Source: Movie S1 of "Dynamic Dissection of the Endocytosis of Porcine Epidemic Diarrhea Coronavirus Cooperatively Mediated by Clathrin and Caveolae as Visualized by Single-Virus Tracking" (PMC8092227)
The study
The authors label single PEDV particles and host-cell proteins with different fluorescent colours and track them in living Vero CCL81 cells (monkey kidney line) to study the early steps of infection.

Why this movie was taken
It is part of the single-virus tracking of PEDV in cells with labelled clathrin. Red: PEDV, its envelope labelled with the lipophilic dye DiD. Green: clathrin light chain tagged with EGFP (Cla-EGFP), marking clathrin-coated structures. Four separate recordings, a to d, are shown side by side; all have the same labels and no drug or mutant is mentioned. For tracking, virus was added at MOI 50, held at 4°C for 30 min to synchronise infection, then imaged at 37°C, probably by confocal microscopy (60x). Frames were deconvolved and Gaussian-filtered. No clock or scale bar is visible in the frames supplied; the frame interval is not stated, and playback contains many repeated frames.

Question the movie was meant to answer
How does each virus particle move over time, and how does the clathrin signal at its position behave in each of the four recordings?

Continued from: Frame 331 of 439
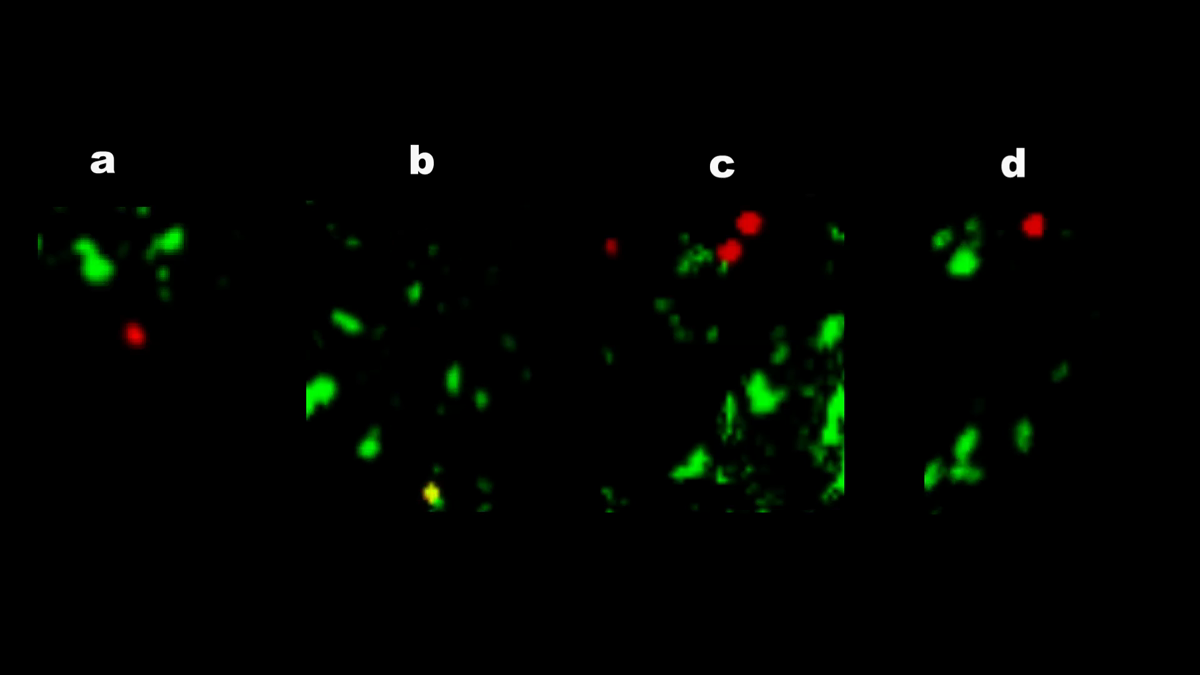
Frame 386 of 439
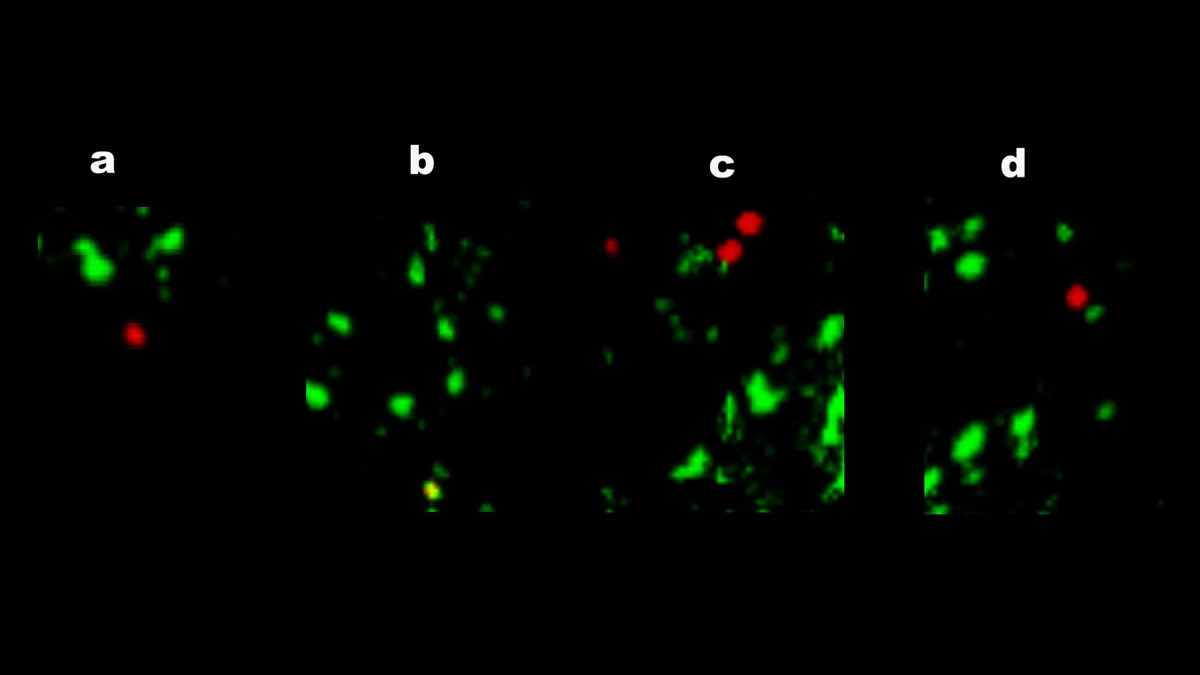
Particle d stops travelling long distances and shuttles instead. It leaves the clathrin cluster I saw it approach, so that was a pass, not delivery, then moves back and forth in steps of roughly one to two of its own widths. Twice it comes back to the very place where it paused on its way across, and both times a clathrin spot there overlaps its edge, stays fixed, and is left behind. It ends uncoated beside another clathrin spot. This fits an uncoated vesicle, probably on microtubules, that repeatedly meets one clathrin-bearing site, perhaps an endosome; nothing here reports docking. A small second DiD body appears briefly beside it, perhaps another virion or a membrane fragment. The last two recorded steps in d are unchanged, a pause or the end of that recording.

Particle b starts to come apart from its clathrin. The Cla-EGFP weakens by more than half over several steps and lies beside the virus rather than over it. The virus then slips about one width, partly out of the field, with little detectable clathrin, before returning to its old site with Cla-EGFP again; nearby clathrin bodies do not shift with it. The return argues against lasting uncoating; a tethered pit that moved out of view and back is possible, as is one virion replacing another. Recordings a and c remain unchanged.

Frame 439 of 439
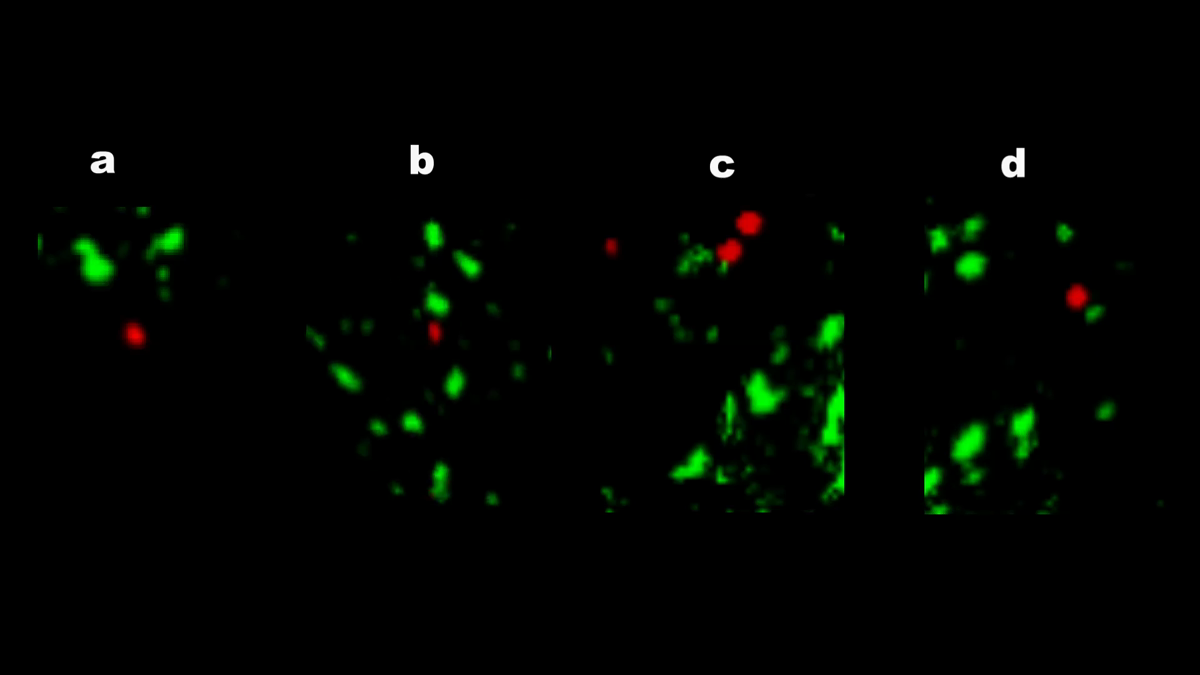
Particle b finally leaves its clathrin site, running bare. Through most of this interval it stays confined, with Cla-EGFP lying mainly to one side and only partly overlapping. Clathrin is still strong at the virus three recorded steps from the end of the movie. In the next step an elongated DiD body of nearly the same size and brightness lies about two particle widths away without detectable clathrin, and none is left at the old site. In the last step it lies more than six widths farther on in roughly the same direction, toward the cell's larger clathrin bodies. The intermediate position makes this most likely the same virion, now probably in an uncoated vesicle carried by motors, with entry of another virion into focus less likely.

Unlike in a, where clathrin was lost before the virus moved, loss and departure fall within one step here. A clathrin body stays at b's old site with about half the signal of the step before. Either the virus slipped free of an incomplete or neighbouring coat, or its vesicle shed a coat while other clathrin remained. The clathrin body now next to it was already nearby, so delivery is not shown.

Particle d is unchanged throughout, so its recording has probably ended too, as in a and c.

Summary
PEDV must cross the plasma membrane of Vero cells. In other cells, clathrin coats a growing pit and is stripped soon after scission. Here, particle a sat at a nearly fixed site with Cla-EGFP that, though noisy, averaged about twice as strong in frames 41–91 as in frames 1–36. It lost it by frame 96, ran by frame 111 and reversed by frame 126. This fits coat maturation and release followed by bidirectional, probably microtubule-based, vesicle transport. Particle b's clathrin more than doubled by frame 176, held a plateau to about frame 315 while other clathrin in that cell faded, then moved off-centre; the virus slipped away briefly (frames 376–381) and left bare in the last two recorded steps (frames 436–439). In c, both particles met clathrin only in passing; the lower one stayed confined, then ran past the upper one (frames 201–216). Particle d crept without clathrin, began running at frame 276, crossed the field by frame 331 and shuttled until frame 376. Recordings a, c and d ended early. The frame interval is unknown, so durations and speeds cannot be given.

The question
The movie answers it partly. Particles a and b gain clathrin while held in place, then travel without it: a's loss precedes its run (frames 96–111), whereas b's loss and departure fall in one step (frame 436). The particles in c and d show no sustained clathrin, yet lower c and d also run, while upper c stays put. Confinement with clathrin gain, then loss and a run, matches dengue virus entry through clathrin (PMC2592694) and the restricted and moving stages later reported for PEDV (PMC12233901). Clathrin-linked uptake is therefore likely for a and plausible for b. The bare particles may have used another route, such as caveolae, which PEDV is also reported to use (PMC7011528), lost coats earlier, or remained on the surface. Without a membrane or internalisation marker, or clathrin inhibition, entry and clathrin dependence are unproven.

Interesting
1. Particle a ran three recorded steps after losing clathrin, covering nearly three of its widths at once. In the study's companion recording labelled abortive, a virus also gains and loses clathrin but then only wanders about one width. Losing the coat is thus not enough to tell entry; the run matters. Moderately likely, from one particle each. Test: image dynamin and auxilin, add a pH-sensitive virus label, and measure the uncoating-to-run delay in many particles.

2. Particles a and d reversed direction, which suggests dynein and kinesin on one carrier; purified opposing motors alone make vesicles run, pause and reverse (PMC10662051). Moderately sure for d, followed over many steps; less for a, where virion replacement is possible. Test: label microtubules, then use nocodazole or dynein inhibition. Surface sliding should persist without microtubules.

3. Particle b's clathrin grew, stalled, then slid to one side, and a clathrin body stayed behind when the virus left. A large virus might hold a pit open: vesicular stomatitis virus enters in partly coated vesicles with more clathrin and longer-lived pits (PMC2667253). Low confidence, because neighbouring clathrin or vertical shifts could look similar. Test: faster TIRF imaging with AP2, dynamin and actin, followed by correlative electron microscopy of the site.

